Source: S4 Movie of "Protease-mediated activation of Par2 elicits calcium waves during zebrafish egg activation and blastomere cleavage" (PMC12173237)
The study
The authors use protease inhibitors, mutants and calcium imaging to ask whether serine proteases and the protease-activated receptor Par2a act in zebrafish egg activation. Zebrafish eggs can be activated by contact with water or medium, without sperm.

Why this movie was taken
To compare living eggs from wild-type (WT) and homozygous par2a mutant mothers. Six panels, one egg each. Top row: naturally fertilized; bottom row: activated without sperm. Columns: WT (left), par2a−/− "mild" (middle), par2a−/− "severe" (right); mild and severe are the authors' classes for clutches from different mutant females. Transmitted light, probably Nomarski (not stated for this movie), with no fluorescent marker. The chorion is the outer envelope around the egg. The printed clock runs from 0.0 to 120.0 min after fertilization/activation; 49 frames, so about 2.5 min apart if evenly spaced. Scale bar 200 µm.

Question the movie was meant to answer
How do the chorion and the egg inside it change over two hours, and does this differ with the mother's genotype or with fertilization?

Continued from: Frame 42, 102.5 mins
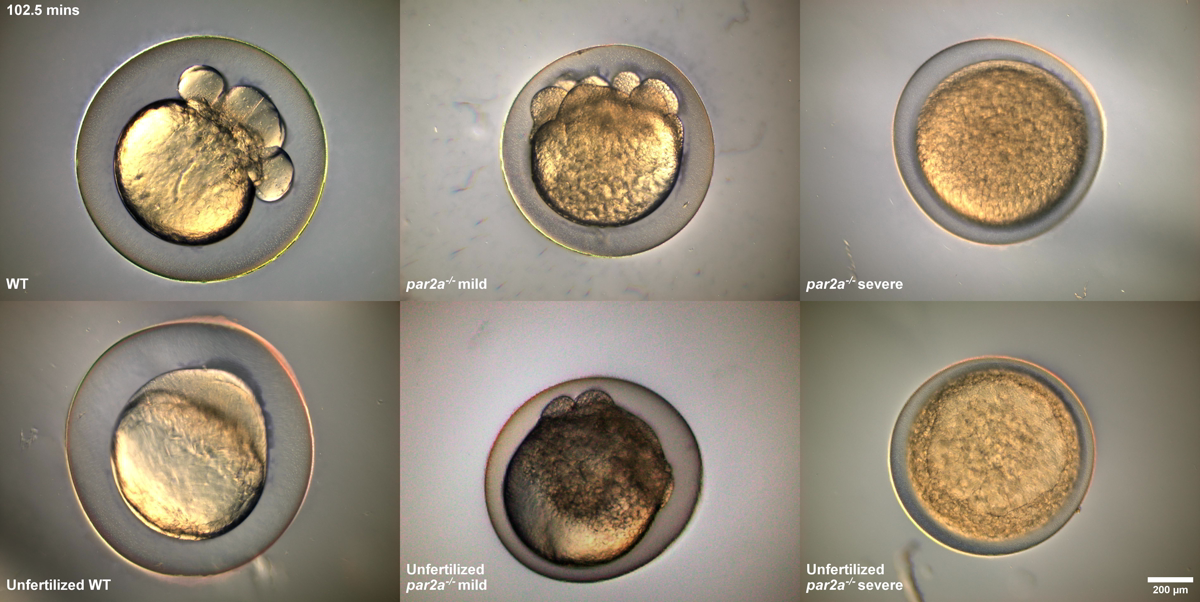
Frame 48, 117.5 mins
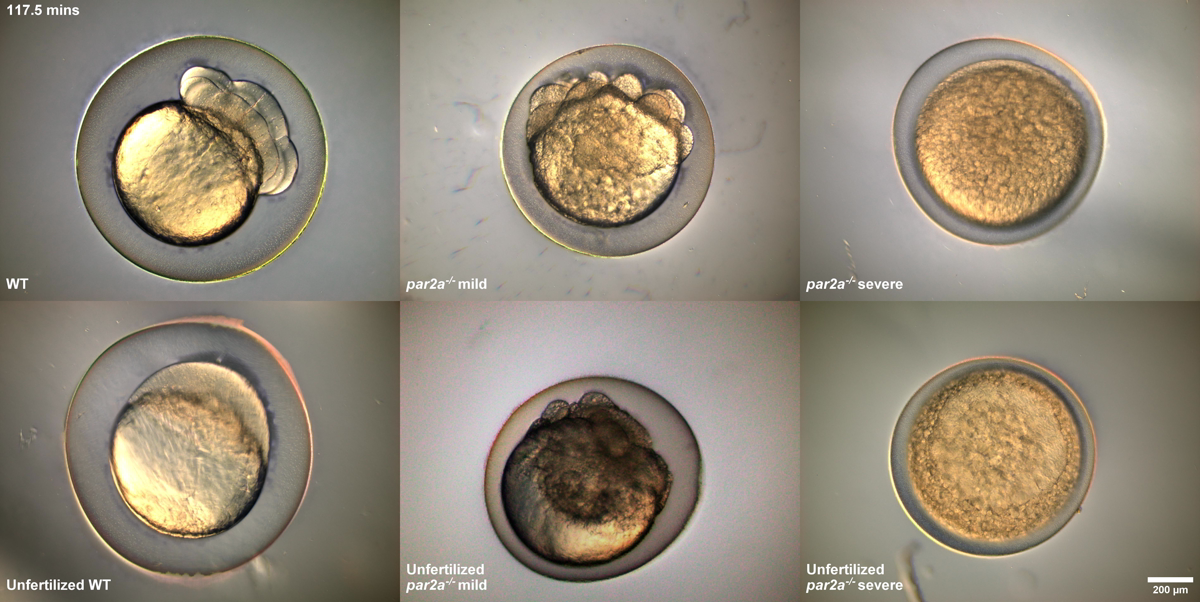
The fertilized WT embryo completes another adhesion-and-division cycle, probably beginning its fourth cleavage. Its four visible blastomeres broaden their contacts from about 105–107.5 min, the outer two flatten by 115, and nested contours, faint at 112.5, run along the row from 115. In zebrafish the fourth cleavage turns two rows of four into four rows, so furrows would lie nearly parallel to this view. The timing, just over 20 min after the last round, fits, though flattening could also expose cells already behind.

The yolk border calms by about 107.5–110 min, then globules rise under the cells. The unfertilized WT disc follows a similar rhythm: its crease is gone by 107.5 min and its shoulder softens, then globules push in from 110. The crease, if a furrow, was therefore abortive, and the maternal oscillator still runs.

The fertilized mild embryo's lobes flatten while yolk climbs between them, then about six or seven show in profile, suggesting further cleavage with poor segregation. The unfertilized mild egg keeps its two prominent lobes, while the flatter region beside them bulges again and coarse lobes roughen the yolk from about 110 min, a further irregular round of pseudocleavage. Both severe eggs remain uncleaved, one with a thin granular cap and one with a broad granular crescent.

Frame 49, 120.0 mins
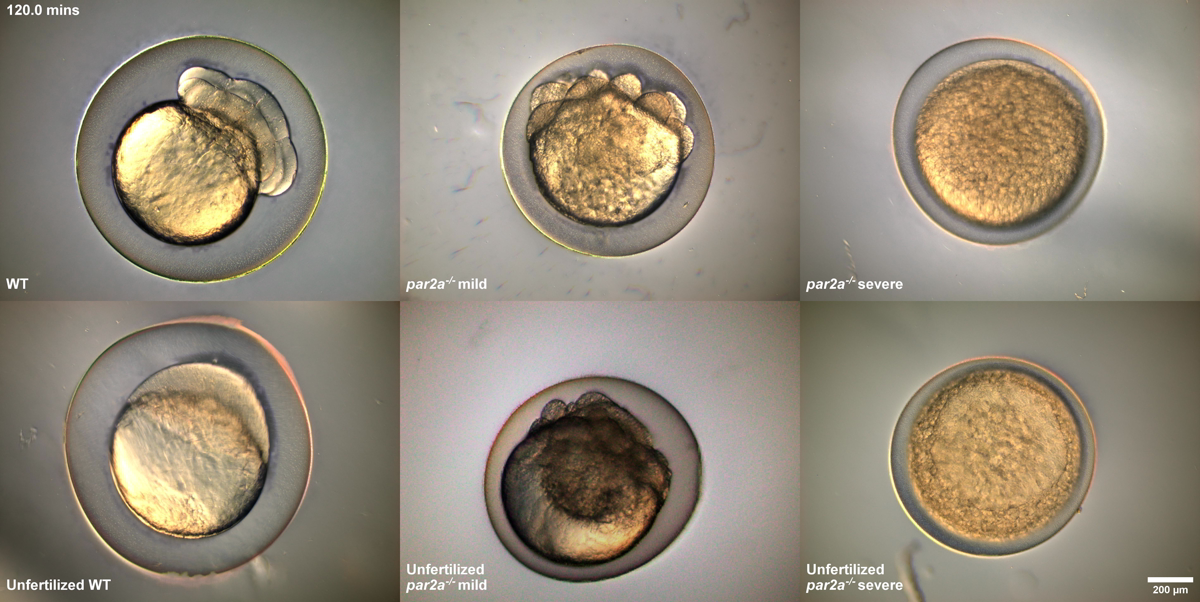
The fertilized WT embryo is rounding up again after its latest division. Notches between its blastomeres sharpen slightly while the nested contours persist, supporting a fourth cleavage, though cells behind still can't be counted. In the unfertilized WT egg, globules still blur the base of the undivided disc. The mutants barely change.

After two hours, both WT chorions measure about 1.1 mm, against 0.92–0.95 mm in all four mutants, with or without sperm. The mother's genotype therefore tracks chorion elevation, while fertilization mainly decides, in WT and mild eggs, whether cleavage is orderly. The fertilized mild embryo cleaves inside a chorion little wider than the severe ones, so elevation, cytoplasmic segregation and the cell cycle can fail to different degrees. Small chorions do not by themselves block development: eggs lacking maternal Larp6 barely elevate them yet develop normally [PMC7055395]. The severe eggs end with a thin granular cap or a broad granular crescent, but no clear disc or furrow, as expected if loss of Par2a weakens an early trigger such as calcium release. This movie doesn't measure calcium, and one egg per condition can't exclude poor egg quality.

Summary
Activation makes the zebrafish egg release cortical granules, which draw in water and lift the chorion; cytoplasm then streams out of the yolk to form a blastodisc. Both WT chorions were already raised at 0 min and reached about 1.1 mm by 12.5–27.5 min. A clear cap appeared in the fertilized WT egg by 12.5 min and in its unfertilized counterpart more gradually; both deepened fastest after about 27.5–30 min, the known fast phase of streaming [PMC11302925]. The fertilized egg began cleaving at 45–47.5 min and kept dividing, while the yolk border roughened and calmed in cycles. The unfertilized WT egg built a disc, but its furrow at 75–80 min regressed.

Mutant chorions rose less, to about 0.92–0.95 mm. The fertilized mild egg cleaved nearly on time through granular, poorly cleared cytoplasm. The unfertilized mild egg also raised a granular cap, domed at about 67.5 min, which broke into irregular lobes from 75 min. The severe eggs never cleaved, but they did reorganize slowly: a granular crescent grew in the unfertilized egg from about 22.5 min to more than 120 µm, and a thin granular cap of about 40 µm formed in the fertilized one at 32.5–35 min, without a clear disc. Par2a's molecular step is not visible here.

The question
The movie answers partly: the differences are clear, but there is one egg per condition. Chorion elevation follows maternal genotype rather than fertilization: at 27.5 min both WT chorions are wide and all four mutants' are narrower. Mild and severe chorions end at similar diameters; severe eggs are larger, so their perivitelline spaces are narrower. The egg itself separates the classes better. At 60 min WT has clear discs, both mild eggs have granular caps and the fertilized one is cleaving through its cap, while severe eggs have only a thin cap or crescent. At 87.5 and 120 min, only fertilized WT and fertilized mild eggs show sustained cleavage. Elevation before 0 min was missed, and calcium, granule release and sperm entry are not measured. Companion movies from the study show a weaker, shorter calcium signal in a severe egg, and beads that stay put in a severe yolk while WT beads travel toward the blastodisc. Small chorions need not follow from calcium alone: they also arise when granule release fails [PMC11302925] or the chorion is built abnormally [PMC7055395].

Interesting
1. The unfertilized WT egg repeatedly pushes yolk globules into its disc and retracts them, about every 20 min, with one abortive furrow. The unfertilized mild egg starts to lobe at the same 75 min. A maternal cell-cycle oscillator may drive cortical contraction without sperm. I am moderately confident; tilting could exaggerate it. Test with a live CDK1 reporter, CDK inhibition and faster imaging of many eggs.

2. The fertilized mild embryo cleaves nearly on schedule despite poor yolk clearing and a small chorion; its probable third cleavage even comes about 5 min before WT's. Par2a loss may impair streaming and elevation more than the cell-cycle clock. I am fairly confident of the uncoupling in this egg, less of its cause. Test by imaging F-actin and calcium together, and by restoring Par2a or triggering calcium release.

3. The unfertilized severe egg swells about 4% between 2.5 and 10 min while WT eggs shrink, narrows again by about 32.5 min, then slowly re-widens as its crescent grows; the fertilized one widens slightly too. This could be water uptake with weak, slow segregation, or relaxation and flattening. I am confident of the crescent, not of its cause. Test with cytoplasmic and yolk labels, 3D volume measurements, and uninseminated controls from several females.

